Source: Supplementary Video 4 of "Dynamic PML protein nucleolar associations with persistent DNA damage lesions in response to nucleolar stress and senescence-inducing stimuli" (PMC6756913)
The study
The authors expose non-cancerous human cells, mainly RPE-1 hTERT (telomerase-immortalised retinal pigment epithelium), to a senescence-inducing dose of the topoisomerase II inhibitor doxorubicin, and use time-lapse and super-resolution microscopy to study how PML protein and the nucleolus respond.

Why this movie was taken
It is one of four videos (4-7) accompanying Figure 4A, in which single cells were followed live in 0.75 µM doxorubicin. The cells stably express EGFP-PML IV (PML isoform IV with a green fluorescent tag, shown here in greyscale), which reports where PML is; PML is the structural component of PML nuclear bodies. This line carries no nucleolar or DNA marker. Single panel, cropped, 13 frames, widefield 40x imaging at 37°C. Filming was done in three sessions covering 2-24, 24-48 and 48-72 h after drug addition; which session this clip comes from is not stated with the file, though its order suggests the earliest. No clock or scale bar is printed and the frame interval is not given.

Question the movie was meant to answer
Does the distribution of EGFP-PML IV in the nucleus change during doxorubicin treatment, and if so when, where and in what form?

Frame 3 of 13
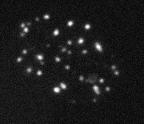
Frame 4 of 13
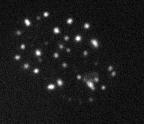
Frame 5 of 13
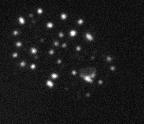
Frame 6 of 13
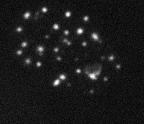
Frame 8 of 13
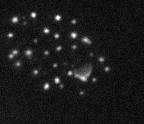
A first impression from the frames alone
The PML layer gains its footprint early and then mainly gains density. Seen: the patch widens quickly up to about frame 8, when arms, base and sheet already occupy nearly their final outline. From then to frame 12 the outline changes only slightly by eye, while the sheet and arms become much brighter and sharper. Inference: PML may first claim a surface of fixed extent, then thicken, pack or fill more binding sites within it. The alternative is a layer creeping outward by its edge, which would enlarge the outline as signal rose. A limited binding territory would also explain why signal paused at frame 13 with the cup still open. Tilt or improved focus could contribute, although neighbouring bodies do not sharpen in parallel.

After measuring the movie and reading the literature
PML cup brightens more than it spreads
In one filmed cell, the PML coat on what is probably a drug-stressed nucleolus gained more brightness than area, but its arms were still lengthening, and a second filmed coat mostly spread instead.

Three tests that the claim needs cannot be run: 3D imaging, a nucleolar marker and FRAP. The repeat test came out against it (0 of 1). What follows describes one cap in one cell.

Under doxorubicin, PML forms a bowl at the pole of a nucleolus. The first reader proposed that this bowl claims its surface early and then mainly gains density. The second half is partly right; the order and the fixed territory are not established.

From frame 8 to 12, about 20 minutes at the 5-minute interval of Fig 4A, signal rose 53% and the faint outline 29%. Brightening alone enlarges an outline through blur, so I scaled frame 8 to the later signal and measured it again. The real outline exceeded this by only 6-7% at low thresholds and 16% at a higher one. Three quarters of the gain fell inside the old faint outline, half inside the old bright outline. Radius of gyration still grew 13%.

A pre-existing PML body joins the base by frames 4-5 and distorts peak-scaled measures. With the base removed, signal rose 64-73%, area 33-36% and signal per pixel 22-29%. Half-peak area grew only 12-35% and was nearly flat from frame 9. That supports the reader. But before frame 8 signal per pixel had risen just as much (23-29%), and the faint-outline slopes are similar before and after (0.52-0.61 and 0.41-0.58). Half-peak and threshold-40 slopes do fall after frame 8, so the tests disagree about a change of mode.

Focus, overall brightness and saturation do not explain this. Tilt remains possible for shape, but should not raise integrated signal (inference).

In Cap#4, the only other cap-forming movie opened, averaged frames 7-9 to 16-18 gained 92% in signal. Area at threshold 12 grew 200 to 326 pixels, against 263 expected from brightening alone. Mean signal stayed at 23 until frame 12 and then rose to 30, so it mainly spread, with some late brightening. It is faint.

The paper shows this cell as Cap#1 and says diffuse PML accumulates at the nucleolar pole; SIM shows the bowl, and Supplementary Fig 7C another cap forming. None of these plots growth. GFP-PML IV residence at ordinary bodies is about 337 seconds, so where new PML enters cannot be read from these frames.

I favour mixed growth, more density than area (probability 0.6), over a fixed territory (0.2). The frame-13 pause is one frame and supports no limit.

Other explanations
1. Fixed binding territory claimed first, then filled (the finding's inference).
For: half-peak area off the base nearly flat from frame 9; 75% of gain inside the old faint outline; Cap#2 in Fig 4A looks roughly constant in extent while brightening (by eye).
Against: density rose as much before frame 8 as after; extent still grew; Cap#4 spreads.
Probability 0.2.

2. Tilt or rotation of a bowl as main cause of the shape change.
For: single view, no nucleolar marker.
Against: tilt should roughly conserve widefield signal (inference), which rose 53%. It cannot be excluded for the 13% lengthening.
Probability 0.12.

3. Edge-creep at constant density.
For: Cap#4 fits up to about frame 12 (mean 22.9-23.2).
Against: in the main movie signal per pixel rises 22-29% even off the base.
Probability 0.06.

4. Focus, gain or saturation.
Against: flat spot widths and outside signal.
Probability 0.02.

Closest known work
- PMC6756913 (opened, source; nearest): same cell as Fig 4A Cap#1. Same: PML accumulates at the nucleolar pole and forms a bowl. Different: no area-versus-density measurement.
- PMC11466457 (opened, keyword passages): diffuse PML accumulates around the nucleolar cap to form a bowl, later a funnel or balloon. No growth kinetics in the passages read.
- PMC2854101 (opened, keyword passages): GFP-PML IV residence about 337 s at ordinary nuclear bodies in mouse 3T3 cells, close to one frame interval. It concerns bodies, not nucleolar caps.
- PMC5708645 (abstract only): nucleolar subcompartment movement under actinomycin D; PML not mentioned in the opening read.
Left as new: only the numbers for one cap, and a contrast with a second.

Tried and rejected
- My first verdict, that the finding was not supported, was softened after removing the base: the whole-cup half-peak growth of 42% shrank to 12-35% depending on disc size.
- Fixed-threshold area alone rejected because blur inflates it with brightness; null scaling added.
- Frames 1-4 excluded from slopes because neighbouring bodies fuse with the mask.
- Focus drift, global brightness change and saturation rejected.
- s014 opened in search of Cap#2; it is a small 72x36 file and was not analysed.
- Cap#2 and Cap#3 panels judged only by eye.
- Folders of two other movies seen on disk were not used.

